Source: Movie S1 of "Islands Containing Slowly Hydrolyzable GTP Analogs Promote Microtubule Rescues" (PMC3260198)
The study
The authors work in vitro with purified porcine brain tubulin, without cells. They build single microtubules with a stretch ("GXP island") of mixed GTP-, GDP- and GMPCPP-tubulin in the lattice, and study microtubule dynamics. GMPCPP is a slowly hydrolyzable GTP analog.

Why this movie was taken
It is the time-lapse behind a kymograph of one such microtubule. A rhodamine-labeled GMPCPP seed (red) is fixed to the cover glass. Alexa-488 GTP-tubulin (green) was grown from it, then a brief pulse of rhodamine GMPCPP/GTP-tubulin (red island), then green GTP-tubulin with 400 nM EB1, added to make catastrophes more frequent. EB1 is not described as fluorescent. Seed and island are both red, and neither is labeled in the frames. TIRF microscopy at 28°C, single two-color panel. The seed is 3 µm long; total time 36 min, so about 5 s per distinct frame (estimated). No clock or scale bar is seen. The island mix (74% or 50% GMPCPP) is not stated for this movie.

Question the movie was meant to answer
How does the microtubule's length change over time, and how does its end behave in green stretches and at the red island?

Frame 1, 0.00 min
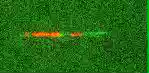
A single microtubule assembled from purified tubulin carries its history along its length. The longest rhodamine stretch is most likely the 3 µm GMPCPP seed, stable because its nucleotide hydrolyzes so slowly. Next comes a short Alexa-488 segment, then a rhodamine patch of roughly 1 µm, which fits the GXP island, and beyond it an Alexa-488 extension of nearly 3 µm, scaled from the seed. This longer arm is probably the faster-growing plus end. A small rhodamine spot just past the seed's other end could be island tubulin added at the slower minus end.

Tubulin adds at the tip as GTP-tubulin and hydrolyzes its GTP after incorporation, so a GTP-rich cap protects a strained GDP lattice. When the cap is lost, protofilaments peel outward and the end shrinks rapidly: catastrophe. Regrowth from a shrinking end is rescue. EB1, unlabelled here, makes catastrophes more frequent, so depolymerizing ends should reach the island often. The experiment tests whether its mixed GTP-, GDP- and GMPCPP-lattice stops shrinkage and restores growth, or lets it continue toward the seed.

At this moment the microtubule has already polymerized past the island, whose lattice is intact. One frame cannot show whether the distal tip is growing, paused or shrinking.

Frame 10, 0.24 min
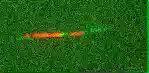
The microtubule keeps both its length and its island over these roughly 14 seconds, so the distal end has not gone through a sustained catastrophe. In other in vitro work, a shrinking plus end loses around 10 µm per minute or more, enough to consume most of this Alexa-488 arm, yet the arm still reaches about as far past the island. Slow growth or a pause both remain possible, because a few tenths of a micron would be hard to resolve here.

The arm instead swings off the seed's axis and turns faint and diffuse just beyond the island. This is probably an unattached GDP lattice fluctuating during exposure and partly leaving the thin TIRF field, perhaps helped by flow or a flexible junction. Dimming here therefore does not mean subunit loss.

Faint Alexa-488 signal now appears beyond the small rhodamine spot at the other end, supporting the idea that it is a minus-end island with later GTP-tubulin added to it.

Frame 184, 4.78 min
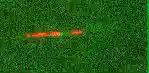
The microtubule lengthens slowly throughout this interval while its unanchored arm keeps swinging in and out of the thin TIRF field. Scaled from the seed, the Alexa-488 arm beyond the island extends from roughly 2.8 to 4.4 µm by 4.6 min, about 0.3 µm per minute. This favours slow growth over the pause left open earlier. The arm almost vanishes near 1.5 min and fades several more times, but each time its tip returns on the same slow trend, so the GDP lattice bent away from the glass rather than shrinking and regrowing.

At 4.78 min the arm is again reduced to a faint haze. Depolymerization after cap loss could remove it this quickly, but the haze still lies along the arm's former path out to nearly its full length. Another swing is therefore more likely than a catastrophe, although EB1 should make catastrophes frequent here. A lasting absence of the arm would be needed to diagnose one.

The island and the Alexa-488 segment behind it persist, and no depolymerizing end has been seen to reach them.

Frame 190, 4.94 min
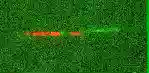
The microtubule shows that its arm was only out of the TIRF field at 4.78 min: the Alexa-488 lattice is back within about 5 s and stays visible, ending a little over 4 µm beyond the island, where it ended before. Rebuilding that length by polymerization would take tens of microns per minute, far above this arm's few tenths of a micron per minute.

The island, tilted slightly off the seed's axis when the arm was missing, now lies nearly in line with it. This fits a free lattice pivoting beyond the anchored seed. The arm is dimmest just past the island and brighter farther out, so its proximal part probably still bows away from the glass.

The distal tip shows no resolvable net growth or shrinkage here. No depolymerizing end has yet been seen reaching the island, so its ability to stop shrinkage remains untested.

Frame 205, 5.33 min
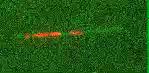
The microtubule keeps its full length while its unanchored Alexa-488 arm keeps swinging out of the TIRF field and back. Twice the arm fades almost completely, near 5.02 and 5.25 min, and each time it reappears within about 5 s, reaching a little over 4 µm past the island. Repeated loss and regrowth would need tens of microns per minute in both directions, so thermal bending of an intact lattice is far more likely. A single frame without the arm is therefore not evidence of catastrophe.

Any tip growth is too small to resolve, as expected if a few tenths of a micron per minute continued for only 23 s. The seed now tilts slightly together with the island and minus-end segments, so the microtubule probably pivots a little on sparse attachments rather than bending only at a flexible junction. The minus-end Alexa-488 cap also persists. The island still has not met a depolymerizing end.

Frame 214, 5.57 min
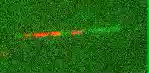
The microtubule holds its length for another 14 seconds while its distal arm keeps bending, so this is still thermal motion of an intact polymer, with no resolvable assembly or disassembly. At 5.39 min the arm briefly lies flat and in line with the seed, and the whole Alexa-488 lattice shines as one continuous, straight filament from the island's edge to a tip a little over 4 µm away. This is the clearest length so far. It fits a tip that is still growing slowly or paused.

Six seconds later the stretch next to the island has faded again and the distal part has shifted sideways, then most of the arm returns, tilted off the axis. The continuous filament seen just before shows that this gap is not a break or local loss of tubulin, which supports the earlier idea that the proximal arm bows out of the TIRF field.

The island and minus-end segments persist, with no depolymerizing end at the island yet.

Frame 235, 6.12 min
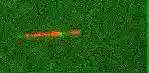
The microtubule now probably undergoes a real catastrophe, with its Alexa-488 arm shrinking back to the island. The arm still reaches about 4.5 µm past the island at 5.86 min, shortens to a faint stretch of nearly 3 µm at 5.93 min, and is gone at 6.01 and 6.12 min. This loss from the tip inward implies over 20 µm per minute, fast but plausible for a GDP lattice that has lost its cap. Earlier disappearances reversed within a few seconds, whereas this one lasts at least 6 s. A longer swing out of the TIRF field is not excluded, especially as the last visible stretch was dim.

If it is catastrophe, the island has met its first depolymerizing end and stopped it, at least briefly. At that speed a 1 µm island would vanish in about 3 s, yet it persists with the Alexa-488 segment behind it. GMPCPP-tubulin probably holds the protofilaments together there. No regrowth is visible, so rescue is not yet shown.

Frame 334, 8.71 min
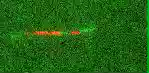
The microtubule has been rescued at the GXP island: its plus end stopped shrinking there and is growing again. The end stays essentially bare until about 6.5 min, then a short Alexa-488 stub of about 0.6 µm appears directly on the island's outer edge by 6.75 min. It reaches only about 0.8 µm by 7.5 min, then roughly 1.7 µm by 8.71 min. Averaged from 6.5 min, that is about 0.7 µm per minute, a plausible polymerization rate, although swinging of the new arm blurs its length.

The old arm never returns, which makes the catastrophe near 6 min far more convincing than another swing out of the TIRF field. GMPCPP-tubulin in the island probably keeps protofilaments from peeling, giving incoming GTP-tubulin time to bind and rebuild a cap over roughly half a minute. The island's outer edge retreats by about 0.1 µm at most, so little of it was lost.

The minus end grows too, its Alexa-488 segment lengthening from about 0.9 to 1.5 µm, roughly 0.3 µm per minute.

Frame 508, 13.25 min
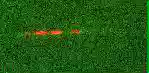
The rescued plus end keeps growing through this interval, so the rescue at the island was productive rather than a brief stall. Its Alexa-488 arm lengthens from about 1.7 µm at 8.71 min to roughly 3.1 µm at 10.98 min, 4.0 µm at 12.50 and 4.2 µm at 13.18 min, about 0.6 µm per minute. At 13.25 min the arm has all but vanished. It was at full length about 5 s before, so shrinkage would have to exceed 50 µm per minute, more than twice the rate of the first catastrophe. The lattice has therefore most likely bent out of the TIRF field again.

The minus end, in contrast, probably undergoes its own catastrophe. Its Alexa-488 segment, about 1.5 µm long, disappears within roughly 10 s near 11.2 min and stays away for about a minute, much longer than the swings. The rhodamine patch beside the seed persists, so shrinkage stopped on its probably GMPCPP-containing lattice. From about 12.3 min a new Alexa-488 stub starts at the patch and reaches nearly 0.9 µm by 13.25 min: a minus-end rescue at an island-like patch.

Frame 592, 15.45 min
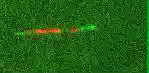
The microtubule undergoes its second catastrophe and is rescued at the GXP island a second time. The arm is back at its full 4.3 µm at 13.33 min, so it had only swung out at 13.25. It is then visible to less than 3 µm at 13.41 min, nearly gone at 13.49 and bare by 13.57. That is roughly 20 µm per minute or more, like the first catastrophe, and this time the arm does not return.

The end stays bare for about half a minute. A trace of new Alexa-488 lattice starts at the island's outer edge near 14.0 min and reaches about 0.8 µm at 14.35 min, 1.1 at 14.72 and 1.8 µm by 15.45 min. This gradual lengthening, close to 1 µm per minute, fits GTP-tubulin addition rather than an intact arm swinging back.

Shrinkage has now stopped at the same place twice, which makes a chance rescue less likely. The island's outer edge again retreats by about 0.1 µm at most, so enough GMPCPP-tubulin probably remains there to hold protofilaments together while a new GTP cap forms.

The minus end keeps growing slowly, its Alexa-488 segment reaching about 1 µm.

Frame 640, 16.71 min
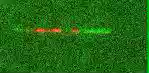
The rescued plus end is now in sustained growth, so the island's second rescue, like the first, was productive. Its Alexa-488 arm lengthens from about 1.8 µm at 15.45 min to 2.2 µm near 15.75, nearly 3 µm near 16.25 and 3.4 µm at 16.71 min, about 1.3 µm per minute. It dims at 15.66 and 15.87 min without clearly shortening, which fits the free lattice leaving the TIRF field rather than losing tubulin.

This is roughly twice the rate of the previous episode. Assembly rates can vary between growth phases as tip structure changes, though bending may have hidden some length earlier. The tip presumably keeps a GTP cap ahead of hydrolysis, and the arm is still about 1 µm shorter than those lost before.

The island persists within the lattice. At the minus end the Alexa-488 segment is dim and flickers, but its tip stays about 1.2 µm beyond the rhodamine patch, so that end is growing slowly or holding its length.

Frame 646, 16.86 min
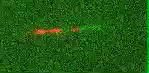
The plus end most likely keeps its length while its distal lattice lifts out of the TIRF field. The bright part of the Alexa-488 arm reaches about 3.4 µm past the island at 16.71 min, then less far at 16.78, and ends near 2.3 µm at 16.86 min, which could look like depolymerization at several microns per minute. However, the whole arm dims together: even the stretch 1 to 2 µm from the island falls to about half its brightness, which loss of subunits from the tip would not do. A faint outer stretch also stays detectable beyond the bright part at 16.86 min.

The seed, island and arm tilt together, as expected for a microtubule pivoting on sparse attachments. This fade is also slower and less complete than the two catastrophes, which cleared over 4 µm of arm in about 10 to 15 s.

The island remains intact and has not met a new depolymerizing end. The minus-end Alexa-488 signal has also faded, perhaps through the same tilt.

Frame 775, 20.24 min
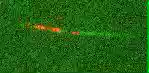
The plus end keeps growing, and its arm becomes longer than either arm lost earlier. The Alexa-488 arm spans about 3.7 µm by 17.25 min, 4.2 µm near 17.8, about 5 µm near 18.25 and nearly 6 µm, lying flat and continuous, near 19.7 min. Assembly is close to 1 µm per minute until about 18 min and nearer 0.5 µm per minute afterwards. The arm fades at 18.56 and 19.11 min, but faint lattice remains, which fits bending.

That this arm outlasts the earlier lengths is expected if catastrophe depends on chance cap loss rather than a fixed length. At 20.24 min the whole microtubule pivots, seed included, and the dim tip shows no clear shortening. The intact island was not challenged here.

The minus end probably goes through a second catastrophe. Its Alexa-488 segment, about 1.5 µm long, disappears within about 5 s near 18.2 min and stays away for roughly 2 min, with at most a trace returning by 20.24 min. The rhodamine patch persists, so shrinkage probably stopped there again.

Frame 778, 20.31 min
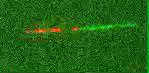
The microtubule's plus end is still long and has not gone into catastrophe: the tip that looked dim at 20.24 min is intact lattice. Within about 4 s the Alexa-488 arm settles into a sharper, continuous filament reaching roughly 6 µm past the island, about as far as it did near 19.7 min. Growth within these few seconds is too small to resolve. The dimming was therefore probably distal lattice lifting out of the TIRF field.

The seed swings back toward its earlier axis, while the island and arm now tilt the opposite way. Loose seed attachments plus thermal bending of the free lattice would explain this. The Alexa-488 segment between seed and island is now very faint, but it must still be there, since the island moves with the arm. It has dimmed gradually since the start, so its fluorophores have probably bleached, unlike those of the freshly added arm.

The island remains intact and unchallenged. Minus-end Alexa-488 lattice is not clearly detectable.

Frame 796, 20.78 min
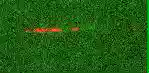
The plus end most likely stays intact while its long Alexa-488 arm swings abruptly out of the TIRF field. The arm dims at 20.39 min but is back to about 6 µm at 20.47, so that loss was bending. At 20.63 min faint distal lattice still reaches about 6 µm past the island, showing no prior shortening, and about 5 s later nothing is visible.

Depolymerizing 6 µm that quickly would need over 70 µm per minute, about three times the rate of the two catastrophes seen so far. By 20.78 min a diffuse stretch of nearly 2 µm is visible again beside the island, far too long to have regrown in about 5 s at this end's growth rate of roughly 1 µm per minute or less. Bending of intact lattice explains both the loss and the partial return, although one frame with a short arm cannot by itself prove it.

The island persists, and no depolymerizing end has clearly reached it.

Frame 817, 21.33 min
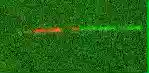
The plus end keeps its long lattice and continues to swing in and out of the TIRF field. The Alexa-488 arm is invisible at 20.97 min yet spans about 6.4 µm past the island at 21.07, and after fading to a haze at 21.23 it returns at about 6.6 µm. Rebuilding that length in roughly 6 s would need over 60 µm per minute.

Compared with about 6 µm at 20.31 min, the tip has probably kept adding GTP-tubulin at near 0.5 µm per minute, so a cap presumably persists. At 21.15 min the arm fades progressively toward its tip and then recovers, so such fading alone cannot diagnose catastrophe; lasting loss and regrowth from the island remain the stronger evidence. The dim stretch within the arm at 21.33 min is probably lattice bowing off the glass.

The island remains unchallenged. The tip is nearing the edge of the field, so further growth may soon escape measurement. At the minus end a new Alexa-488 stub of about 0.7 µm is now visible beyond the rhodamine patch, so growth has probably resumed there after the loss near 18.2 min.

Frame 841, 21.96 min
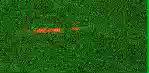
The plus end most likely stays long while its lattice spends more time out of the TIRF field. The Alexa-488 arm, about 6.5 µm long at 21.33 min, is visible to roughly 5 µm at 21.44, about 1.7 µm at 21.65, 3.4 µm at 21.86 and hardly at all at 21.96 min. This sequence is not a simple retreat: the return from 1.7 to 3.4 µm in 13 s is much too fast for polymerization, so bending hid part of the arm.

Faint Alexa-488 signal also remains detectable 5 to 6.5 µm from the island at 21.80 min, so the distal lattice had not been lost by then. As the arm grows longer it should bend away more easily, which would explain why its outer part is now seen less often. The disappearance at 21.96 min alone is fast enough to fit either depolymerization or another swing.

The island persists, and no depolymerizing end has clearly reached it. The minus-end Alexa-488 stub has lengthened to about 1 µm.

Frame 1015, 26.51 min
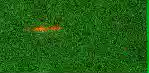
The microtubule undergoes its third plus-end catastrophe, and this time shrinkage runs through the GXP island to the seed. The arm was still intact well after 21.96 min: it reappears at about 6 µm by 22.1 min and spans at least 6.5 µm, to the edge of the field, at 22.5 to 22.67. It swings out near 22.75 and is back about 5 s later. It then shortens lastingly, to about 4 µm at 22.90, 3 µm at 22.98 and 1.5 µm at 23.06, and is gone at 23.14 min, over 20 µm per minute.

The bare island is visible for only two frames, 23.14 and 23.22 min. By 23.29 min it and the Alexa-488 segment behind it are gone, and they stay gone, so the island held the end for about 10 s at most, against roughly half a minute before each rescue. It never vanished during earlier swings with the seed in view, so bending or bleaching is unlikely; breakage behind it is not excluded.

The mixed lattice therefore promotes rescue without guaranteeing it. Probably its GDP-tubulin lets protofilaments peel when no new cap forms in time. The GMPCPP seed persists, with no visible plus-end regrowth for over 3 min.

The minus end loses its Alexa-488 segment of about 1.2 µm near 23.5 min, a third probable catastrophe there. Its rhodamine patch, dim from gradual bleaching, persists.

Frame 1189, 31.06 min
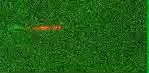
The microtubule is now regrowing from its minus end, while the presumed plus end stays bare at the seed. Beyond the faint rhodamine patch at the minus end, an Alexa-488 stub is visible from about 27.1 min. It extends slowly to roughly 0.8 µm near 28.7, about 1.2 µm near 30 and 1.5 to 1.7 µm by 31.06 min. That is about 0.3 µm per minute, slower than most of the plus end's earlier growth and reasonable for minus-end GTP-tubulin addition; with GMPCPP-tubulin, minus ends add subunits about half as fast as plus ends [PMC10945504].

The new lattice starts beyond the patch, so the probably GMPCPP-containing tubulin there survived and again served as the base for regrowth.

At the other end, neither the island nor a new Alexa-488 arm has returned for over 7 min, which supports real loss. No extension longer than about half a micron is seen there. Soluble tubulin evidently still supports assembly, so this end may be limited by slow templating from the seed, or by very short extensions that collapse unseen.

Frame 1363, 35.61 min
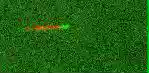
The presumed plus end has started growing again, now directly from the GMPCPP seed. A dim Alexa-488 trace sits on the seed's end from about 33.9 min, stays near the resolution limit for about a minute, and then extends to a bright segment of roughly 0.7 to 0.9 µm by 35.61 min. That last stage is a little under 1 µm per minute, within the range of this end's earlier growth. No rhodamine patch lies within or beyond the new segment, so this is fresh lattice, not the old arm and island swinging back.

The end stayed visibly bare for more than 10 min, whereas both rescues at the island showed regrowth within about half a minute of shrinkage. Slow templating on the blunt seed, or short extensions lost before a cap stabilized them, could explain the delay. The seed remains the permanent backstop, while the island was temporary.

The minus end probably has another catastrophe: its Alexa-488 segment, about 1.8 µm long, disappears within about 10 s near 33.0 min. The rhodamine patch persists, and after about 1.4 min a short stub returns beyond it, so the patch has again stopped shrinkage and supported regrowth.

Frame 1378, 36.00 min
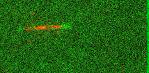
The microtubule keeps its newly regrown plus-end lattice on the GMPCPP seed, with no resolvable net growth or catastrophe over these 23 seconds. The short Alexa-488 segment dims at 35.66 to 35.74 min and again at 35.92 min, but each time it is bright again within seconds. Rebuilding it that fast would need roughly 10 µm per minute, so the segment probably wobbles in the TIRF field. It reaches about 1 µm past the seed at 36.00 min, at most slightly longer than before. At this end's earlier 0.6 µm per minute, only about 0.2 µm of growth would be expected.

The minus-end Alexa-488 stub, 0.6 to 0.8 µm long, flickers beyond its persisting rhodamine patch in the same way. These brief dips differ from its earlier losses, which lasted a minute or more and were followed by gradual regrowth.

The movie ends with the seed carrying new lattice at both ends. The island stopped two plus-end catastrophes and permitted regrowth, but was lost in the third, so in this microtubule it favoured rescue without guaranteeing it.

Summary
The microtubule alternates between slow GTP-tubulin addition and rapid depolymerization, which probably follows loss of its GTP cap; EB1, not visible here, should make that loss more frequent. Its presumed plus end grew at roughly 0.3 to 1.4 µm per minute and shrank at 20 µm per minute or more. Thermal swinging of the free lattice out of the TIRF field repeatedly mimicked catastrophe, as at 4.78, 13.25, 20.78 and 21.96 min.

A first catastrophe near 6 min removed a 4.4 µm arm down to the island, and regrowth was visible by 6.75 min. A second, at about 13.4 min, removed 4.3 µm, with regrowth visible from about 14.0 min. The arm then reached at least 6.5 µm and stayed intact until about 22.8 min. In the third catastrophe it shrank to the island by 23.14 min, and by 23.29 min the island and the Alexa-488 segment behind it were gone.

The GMPCPP seed survived. Its plus end stayed bare for over 10 min, then carried about 1 µm of new lattice by 36 min. The presumed minus end grew at about 0.3 µm per minute and lost its Alexa-488 segment four times (near 11.2, 18.2, 23.5 and 33.0 min), each time back to its rhodamine patch.

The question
The movie answers this clearly for one microtubule, but only partly as a general rule. In Alexa-488 stretches the plus end grew slowly, and its three catastrophes showed no rescue before the island. At the island, shrinkage stopped and growth resumed twice, each time after about half a minute (6.1 to 6.75 min; 13.57 to 14.0 min). The third time the bare island lasted about 10 s at most before it was lost (23.14 to 23.29 min).

The GXP island therefore favoured rescue without guaranteeing it. For comparison, in other work with tubulin alone, 81% of freshly severed plus ends shrank all the way to the seed [PMC7280784]. Three encounters cannot give a rescue probability, and without a GMPCPP-free control island, the cause is not isolated.

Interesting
The island may erode with each encounter. Its outer edge, measured from the seed, lies about 0.1 µm closer after each of the first two catastrophes, and the visible island shortens from about 1.1 to 0.8 µm overall. Rescue may consume the island, making later failure likelier. Confidence is low, since each step is only two to three times the measurement scatter and some shortening came before any encounter, perhaps from bleaching; line profiles across many microtubules could relate remaining island length to rescue.

The minus-end rhodamine patch stopped all four apparent minus-end catastrophes, while the plus-end island failed on its third. Shrinkage may be gentler there, or the patch may be richer in GMPCPP. Confidence is moderate for the events and low for the reason, because polarity and patch composition are inferred; polarity-marked seeds with matched islands at both ends would test this.

The plus end restarted far more slowly from the seed than from the island's edge. A partly frayed or tapered island end might template growth better than a blunt seed. Confidence is low from one event; lag times at both sites should be compared with and without EB1.

Growth may slow before catastrophe: about 0.1 µm per minute after 4 min against 0.3 before, and about 0.5 after 18 min against 1.0 before. Known ageing of microtubule ends, which raises catastrophe probability [PMC8713758], could underlie this. Confidence is low, because swinging blurs tip position.

